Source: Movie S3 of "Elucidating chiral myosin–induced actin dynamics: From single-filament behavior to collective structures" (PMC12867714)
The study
The authors use purified proteins, without cells, in in vitro motility assays. The motor domain of myosin XI from the alga Chara corallina (CcXI MD) is fixed on a glass surface, and the authors film how it moves actin filaments, singly and at high filament density.

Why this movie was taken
It is the higher-salt version of the dense-filament assay (150 mM KCl, physiological ionic strength, instead of the standard 25 mM). Unlabelled actin filaments (2.4 µM initial concentration) mixed with a small fraction of fluorescently labelled filaments were bound to the myosin without ATP, unbound filaments were washed away, and ATP was then added to start movement. Bright signal is labelled actin only; unlabelled actin and myosin are not visible. Single greyscale fluorescence panel, opening with a title card. A clock is printed at upper right; its zero point is not stated. Shown at 10× speed. Scale bar 10 µm.

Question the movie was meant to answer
At 150 mM KCl, how are the actin filaments arranged on the myosin surface, and how, if at all, do they move over time?

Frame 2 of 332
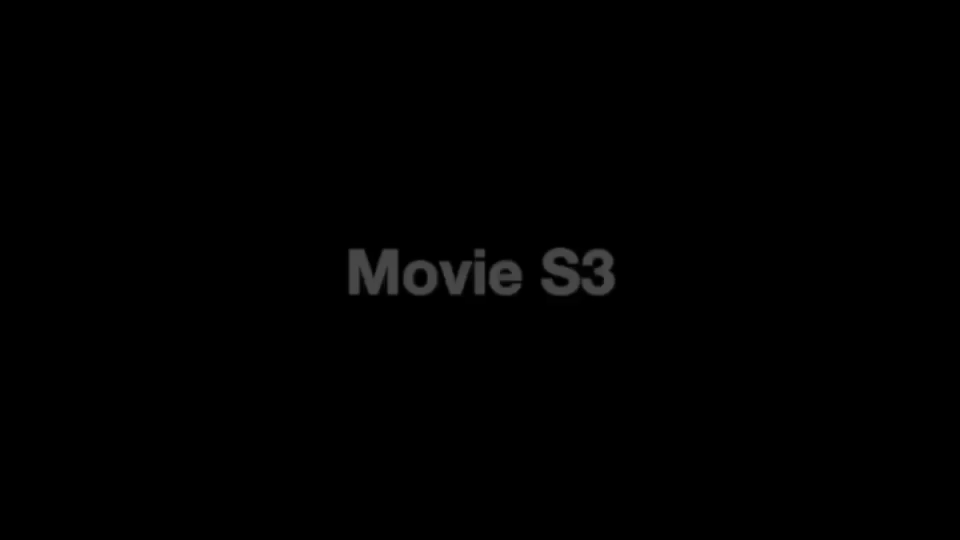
The system is a bed of plant motors working on crowded actin tracks. Motor domains of Chara myosin XI are fixed to glass, so each one binds a filament, makes its power stroke, then releases when a new ATP binds. Because the motors cannot move, the actin does: barbed-end-directed myosins such as this one drive filaments with the pointed end leading. In the living alga the geometry is reversed, and myosin XI runs along fixed, polar actin bundles, dragging organelles and producing the fastest cytoplasmic streaming known.

Two things are being tested. The first is crowding: in other dense motility assays, gliding filaments that collide can align and organise into streams or swirls. The second is salt. At 150 mM KCl, charge screening should weaken the electrostatic part of the actin–myosin attraction, which could let filaments detach once ATP breaks the tight rigor bonds, or could change their speed and how they interact. The sparse labelled filaments report on a mostly invisible population, so dark areas need not be empty of actin.

This frame is only the title card, with no actin signal, so it says nothing yet about filament arrangement, attachment or movement.

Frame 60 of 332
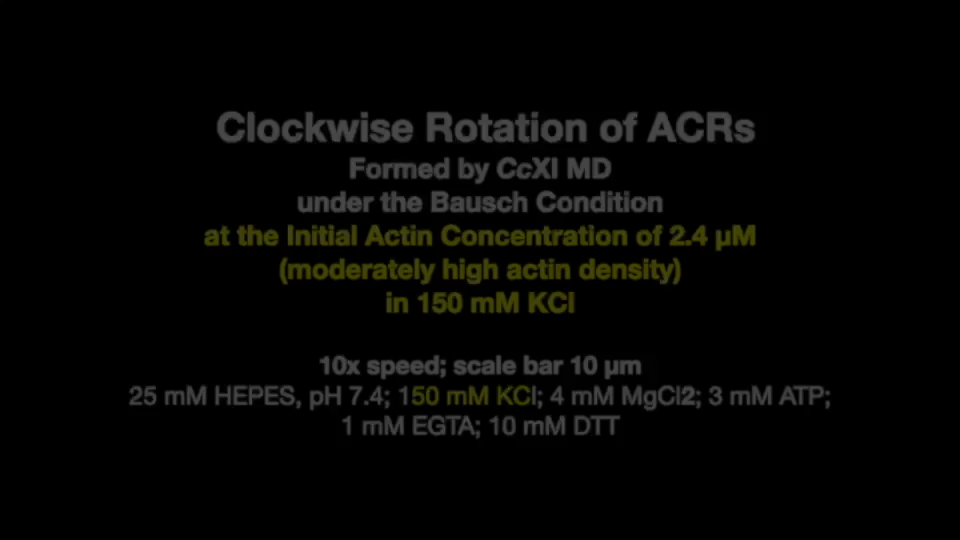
No actin is visible yet, but the caption now defines the chemistry and states the authors' conclusion: clockwise rotation of "ACRs", probably actin rings, formed by the myosin XI motor domain. The movie has still to show this. At 3 mM, ATP should be plentiful, so motors should cycle rapidly rather than linger in rigor. EGTA removes free calcium, a known inhibitor of streaming in *Chara* cells. The listed buffer contains no crowding polymer such as methylcellulose, which other assays use to press filaments onto the surface, so here the motors themselves probably have to hold the actin down despite the salt.

A shared direction would be the telling result. Collisions alone should curl streams equally often left and right, so a consistent clockwise bias needs a molecular source of handedness. One guess is that the motors push slightly sideways on the helical, polar filament, bending its path the same way each time.

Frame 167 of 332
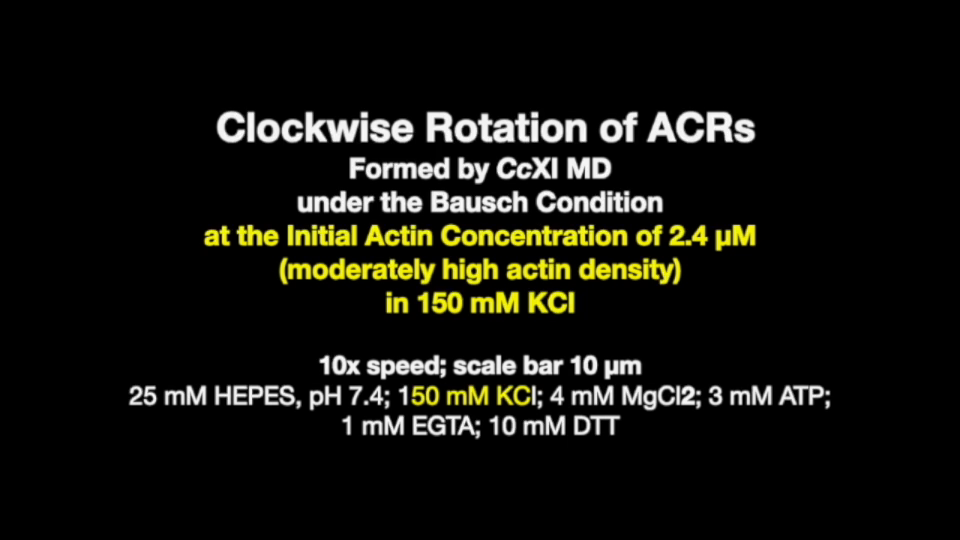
The actin and its motors are still out of view: the same caption stays up throughout, so there is nothing yet to show whether filaments remain attached at 150 mM KCl, form rings or turn clockwise.

The caption's "Bausch condition" probably refers to the dense gliding assay from the Bausch group, in which muscle myosin fragments drove crowded actin into clusters, swirls and density waves above a critical filament density. Using that layout with *Chara* myosin XI asks whether a different motor organises the same kind of crowd differently. The "moderately high" density refers to the 2.4 µM actin loaded. What matters for collisions is how much stays on the motors after the wash and after ATP loosens the rigor bonds, and the higher salt could lower that. Ordered motion here would therefore suggest that enough motors still hold and push each filament for neighbours to interact.

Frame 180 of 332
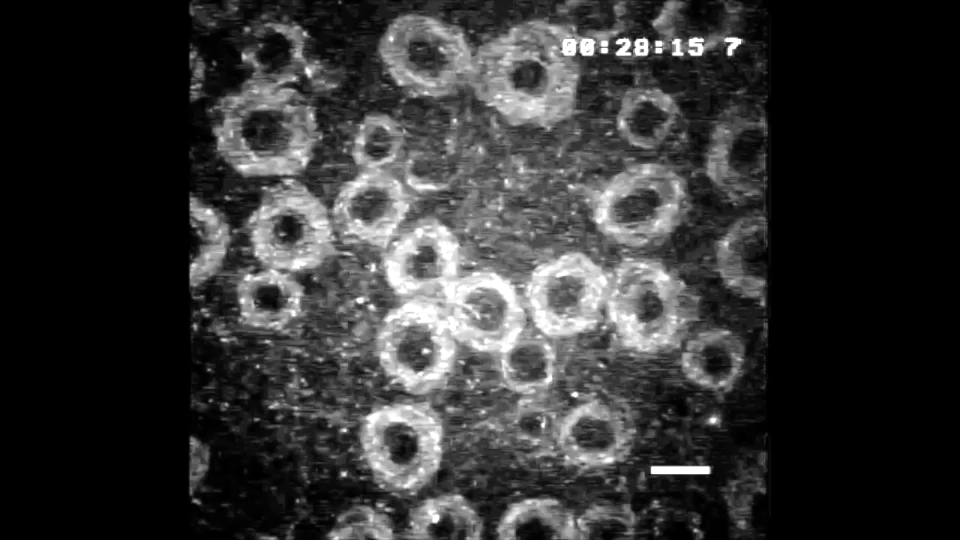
The actin has gathered into many separate closed rings, so a large population of filaments has stayed on the motors in 150 mM KCl with ATP present. More than twenty rings are visible, mostly about 8 to 18 µm across, each a band a few micrometres wide around an actin-poor centre. Many filaments must share each band, and labelled filaments probably sample them at random, so the dim centres likely hold less actin overall. Dimmer speckles between rings show that some actin remains outside them.

The rings' similar curvature suggests a preferred turning radius. That radius, roughly 3 to 7 µm along the bands, is below actin's known persistence length of about 10 µm, so filaments are probably being actively bent by motors and held by their neighbours. Several rings touch yet keep separate outlines. If all turn clockwise, filaments meeting at those contacts would run in opposite directions, which could hinder merging. The rings had formed before this view begins, and one frame cannot show rotation.

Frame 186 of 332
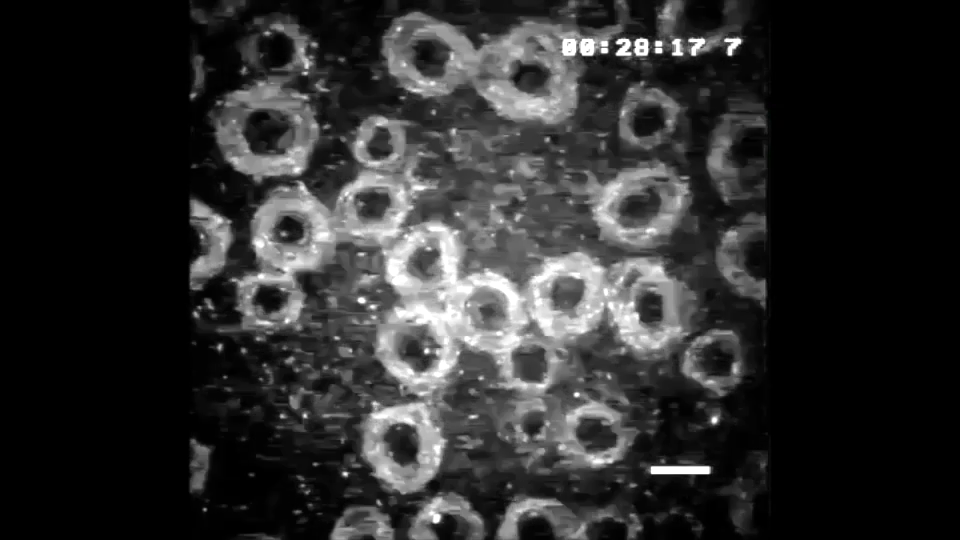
The motors are driving labelled actin clockwise, as displayed, around rings that stay where they are. Over about 2 s on the clock the bright flecks advance along the bands at close to 1 µm/s in most of the rings, about 2 µm in all, while centres and outlines hold and touching rings remain separate. That is only a fifteenth or so of a lap in a mid-sized ring, so neighbouring frames can be matched safely. A shared handedness is what collisions alone would not give, and it supports a molecular bias in how the motors push or bend actin.

The speed is low for a myosin famous for streaming. The isolated motor domain has a shorter lever arm than the native motor, and moved actin at 4.7 µm/s in an earlier assay (PMC8872768); higher salt may lower it further. A few isolated spots outside the bands stay fixed, probably actin stuck to dead motors or glass. Finer changes in the last frame are unreliable because compression smooths it.

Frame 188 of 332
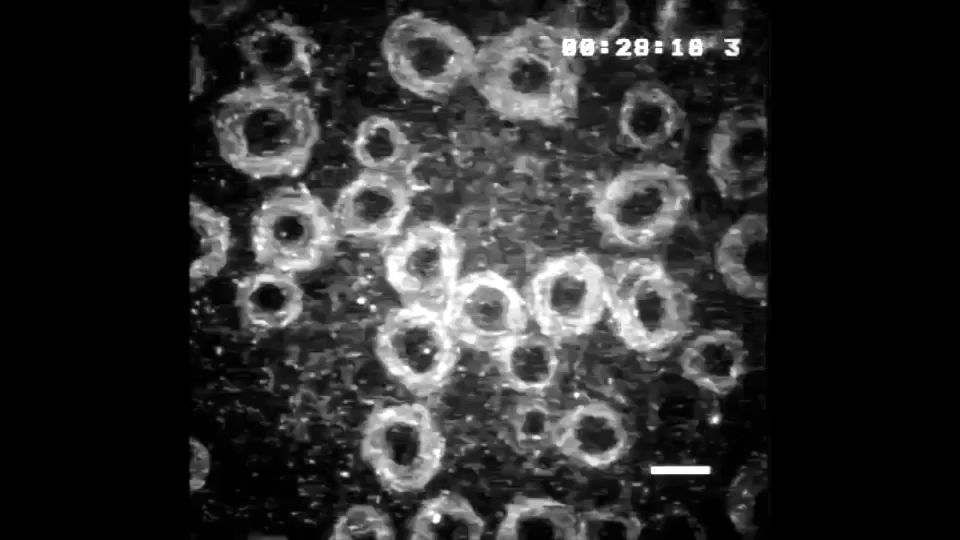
The motors push the actin another half micrometre or so clockwise around each ring in this 0.6 s, while the rings themselves keep their positions and sizes. Several bands show streaks curving along the circumference, which suggests the filaments lie nose to tail around the ring, though compression changes between frames make the finest texture uncertain.

The actin-poor centres vary less than the rings as a whole: most are about 4 to 7 µm across, while outer diameters run from roughly 9 to 17 µm. One guess is that stiffness stops motors from bending filaments much more tightly, setting the inner edge, and larger rings hold extra filaments on outer tracks. A few bright spots stay fixed inside centres, so the surface there can hold some actin, perhaps on inactive motors. All the rings turn the same way, so large and small rings share one handedness.

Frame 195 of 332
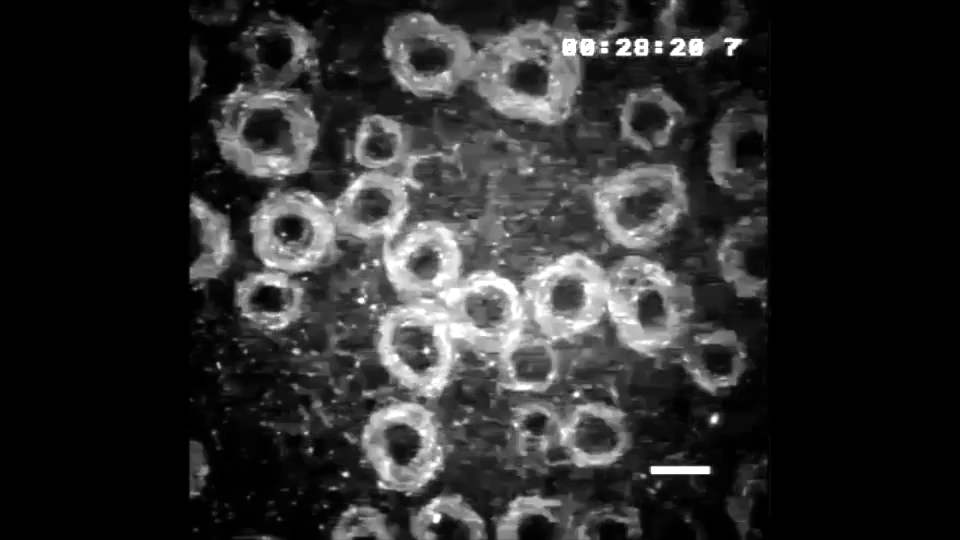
The rings keep turning clockwise at about 1 µm/s over these 2.4 s, and where three of them meet in the central cluster their streams run head-on. Actin on the right flank of the upper ring moves down toward the junction while actin on the facing flank of the middle ring moves up toward it, as two rings with the same handedness must do. A bright strand lies along the upper ring's flank at first, then bright patches gather between the two lower rings, which still keep separate centres.

Those patches are probably where opposing streams press together or overlap. Some filaments may pass from one ring to another, but none can be followed across. Each ring's own stream continues past the junction, so the opposed flow does not stop either ring and may help prevent fusion.

The fixed spots stay put, so the surface itself is not drifting.

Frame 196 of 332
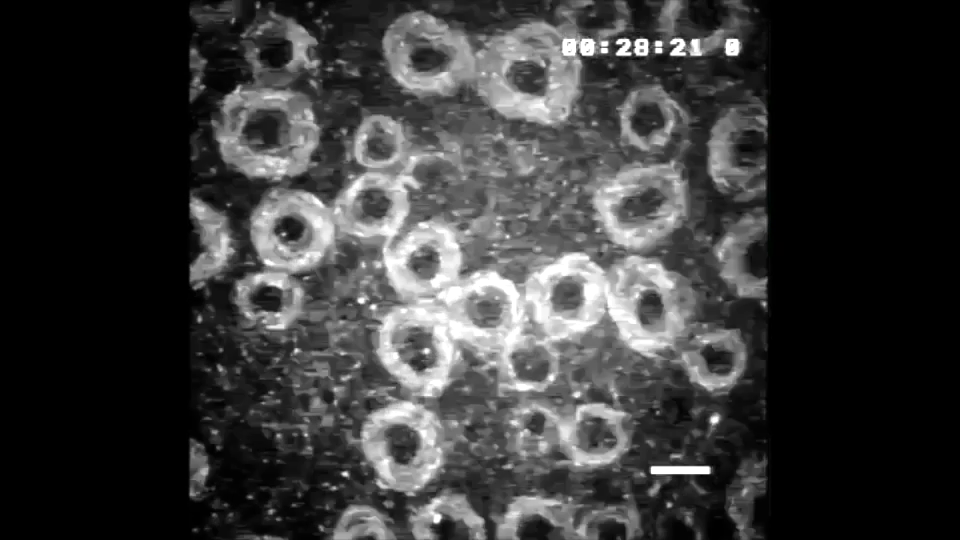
The rings are barely changed after only 0.3 s: the motors carry the actin about 0.3 µm further clockwise, and centres and outlines hold. The bright patch between the two lower rings of the central cluster looks much weaker, and gaps in the upper band of the large ring at the cluster's right end look filled, but actin moving at about 1 µm/s could not have left or arrived over several micrometres in this time. An image refresh, with a field-wide jump in brightness, is the better explanation for both changes. They therefore neither support nor weaken the idea that rings trade filaments.

The rise in brightness between rings has the same cause and does not show recruitment.

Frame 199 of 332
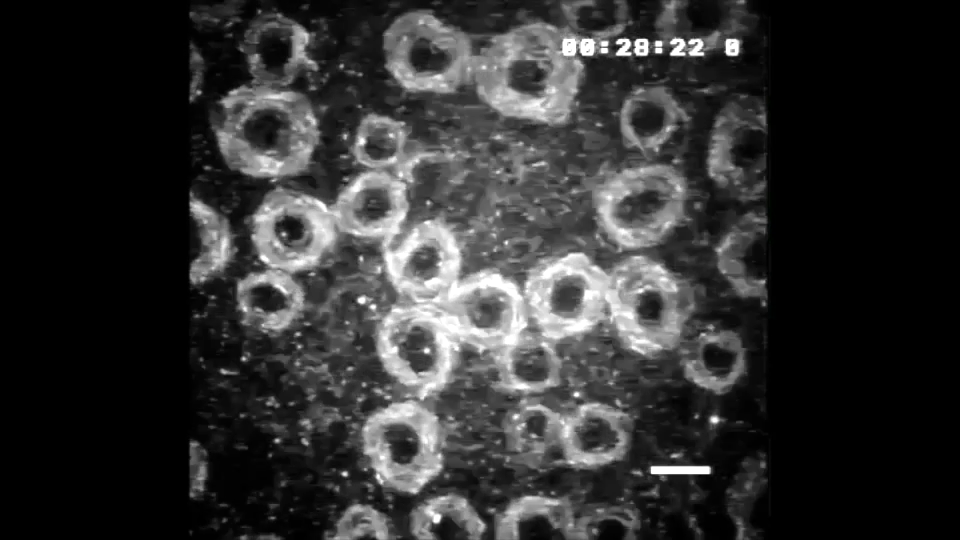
The actin rings keep carrying material clockwise along fixed paths, moving it about 1 µm in this second, a small fraction of a lap. Every ring stays in place with its approximate size and actin-poor centre, so motors are holding the filaments on the curve as they push them.

The actin paths are not all closed rings. Beside the two small rings above the central cluster, a thin arc curves around a dark patch. Since the start it has shifted from the lower side of the patch, round its flank, to its upper side, the clockwise direction shared by the rings. A thin stream with little labelled actin can therefore follow the same handed curve. It may become a ring or lose its filaments; one second cannot decide.

In the central cluster, curved streaks again span the contact between the two lower rings without fusing them. The actin between rings has dimmed again, confirming that its earlier brightening was not recruitment.

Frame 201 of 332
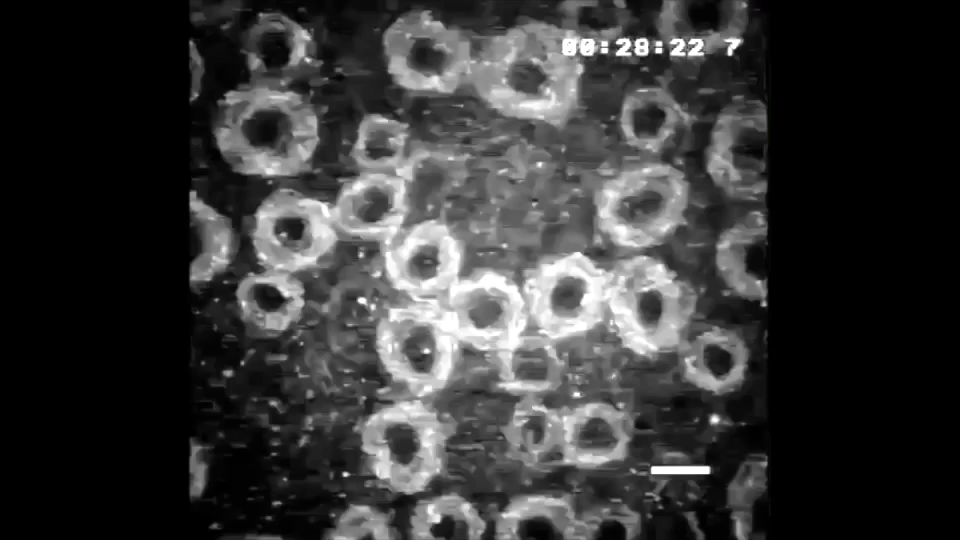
The actin rings persist as stable, clockwise flow paths for another 0.7 s, with no ring gained, lost, merged or moved. A mid-sized ring has a path of about 30 µm, and the actin advances well under 1 µm here, so a lap takes roughly half a minute. The rings' stability over seconds says that filaments stay on their tracks; surviving whole laps is not yet tested.

At the central cluster, a bright strand now runs along the left flank of the thin ring below up to the middle ring. Clockwise turning carries actin up that flank, toward the middle ring's own stream coming down, so this is probably the thin ring's band pressed against its neighbour rather than filaments changing rings. Blurred texture keeps that tentative. The open arc persists, fainter and still unclosed. A one-frame brightening affected the whole field, so it was illumination or gain, not actin binding.

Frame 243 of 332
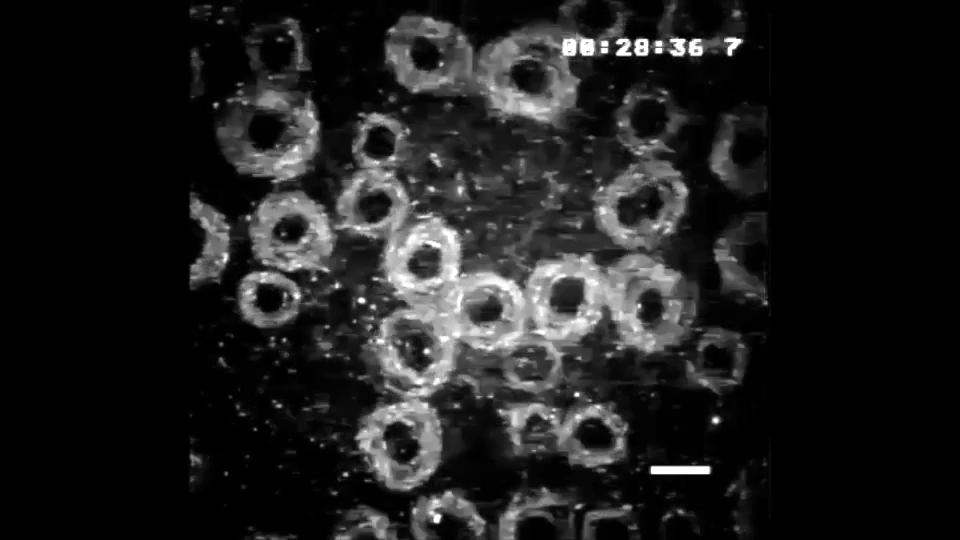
The motors drive the actin clockwise by about 13 µm over these 14 s, nearly half a lap of a mid-sized ring, and almost every ring keeps its place, size and dark centre. Bright clumps stay recognisable as they travel, so filaments seem to keep to their tracks and neighbours rather than mixing quickly. A minority go the other way: in the lower of the two small rings above the cluster, a streak runs counterclockwise at similar speed, so opposed filaments can share a band.

The open arc travels clockwise around its dark patch, breaking into fragments by the end without closing. The smallest ring, below the cluster, gains labelled actin while the thin ring above it loses some, so sparse rings are less steady.

Brightness falls across the field, but the bands keep nearly the same contrast over the gaps. That points to a change in image offset, not general bleaching or filament loss.

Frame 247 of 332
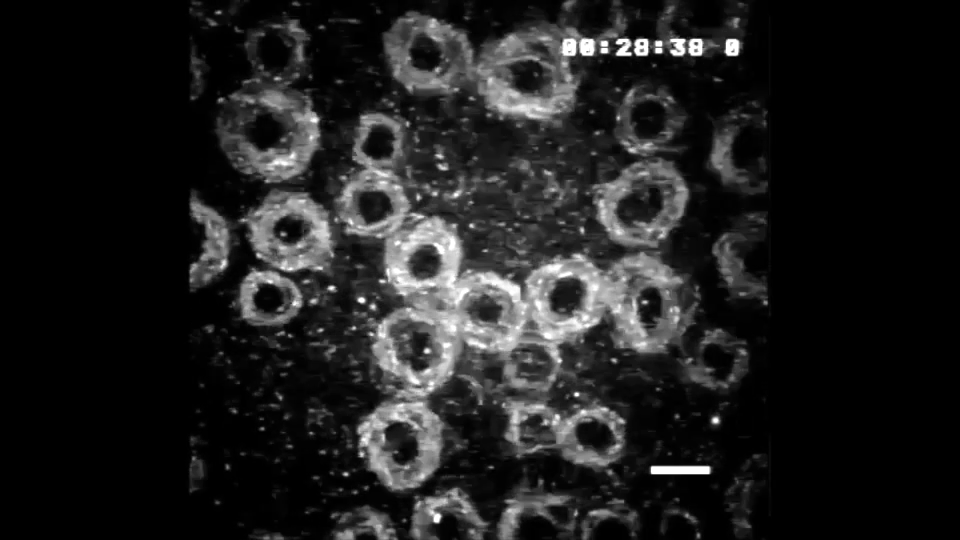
The motors keep the actin turning clockwise in place: over 1.3 s it advances about 1 µm, and no ring forms, breaks, merges or moves.

A thin arc of actin persists below the central cluster, beside its lower left ring, and lengthens slightly around a dark patch, its leading part bending downward in the clockwise sense. Its bend is similar to that of the rings, so even a sparsely labelled stream may follow the preferred curvature outside a full ring, as the earlier open arc did. Whether it will close or disperse is undecided.

The faint rings near the edges regain texture and rounder outlines, so part of their apparent fading was image smoothing. The speckles between rings sharpen at the same time, which therefore does not show new actin binding.

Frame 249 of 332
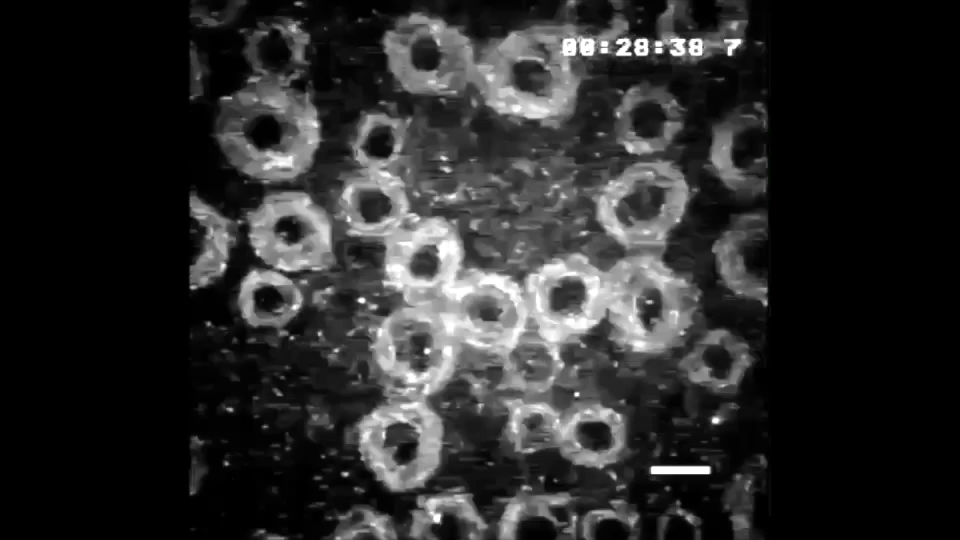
The motors keep each actin ring turning clockwise on its own path: over 0.7 s the actin advances about 0.6 µm, no ring forms, breaks, merges or moves, and the actin-poor centres persist.

Actin signal partly fills the narrow gap between the large ring at the right end of the central cluster and its neighbour above. Filaments moving at this speed would have had little time to spill across, and the streaks are smeared, so image smoothing during the field-wide brightness jump is the likelier cause. The two bands stay distinct.

That brief brightening covers rings, centres and background alike, so it was illumination or gain, not actin binding. The thin arc below the cluster is lost in the smoothed texture, so its fate remains undecided.

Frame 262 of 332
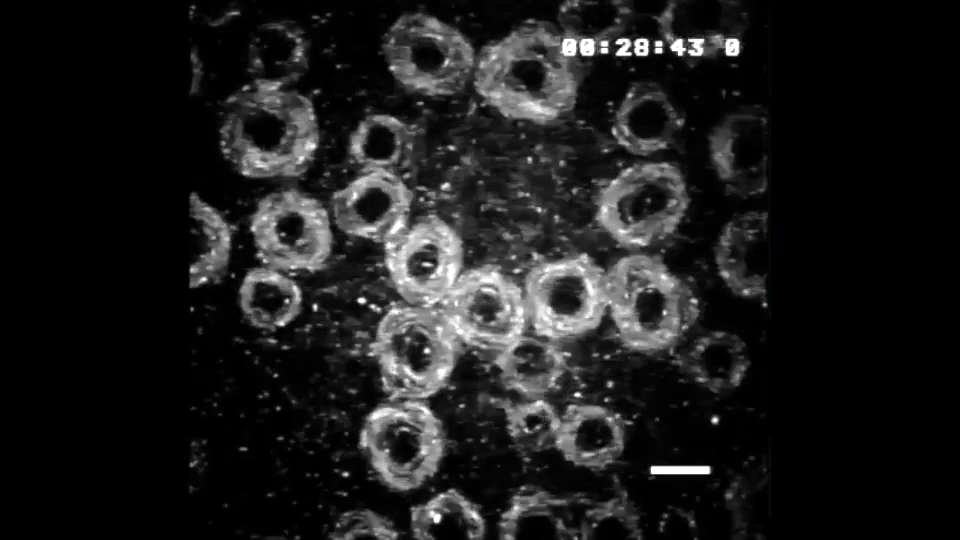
The actin rings keep turning clockwise, advancing about 4 µm in these 4 s, and one neighbour-to-neighbour link forms and slides away. A bright strand several micrometres long joins the lower edge of the cluster's brightest round ring to the right flank of the thin ring below. It comes free of the upper ring first, and the rest moves down the thin ring's flank at about 0.9 µm/s, clockwise with that ring's own stream. This is the clearest sign so far that a stream of filaments may pass from one ring to another. It enters along a flank where it moves with the receiving ring, not against it, which may be what lets it join. Where the filaments began cannot be traced.

The thin arc beside the lower left ring is no longer clear even in sharper frames, so it probably dispersed without closing. A bright streak now sits in one ring's formerly dark centre, perhaps a few filaments on a tight inner track.

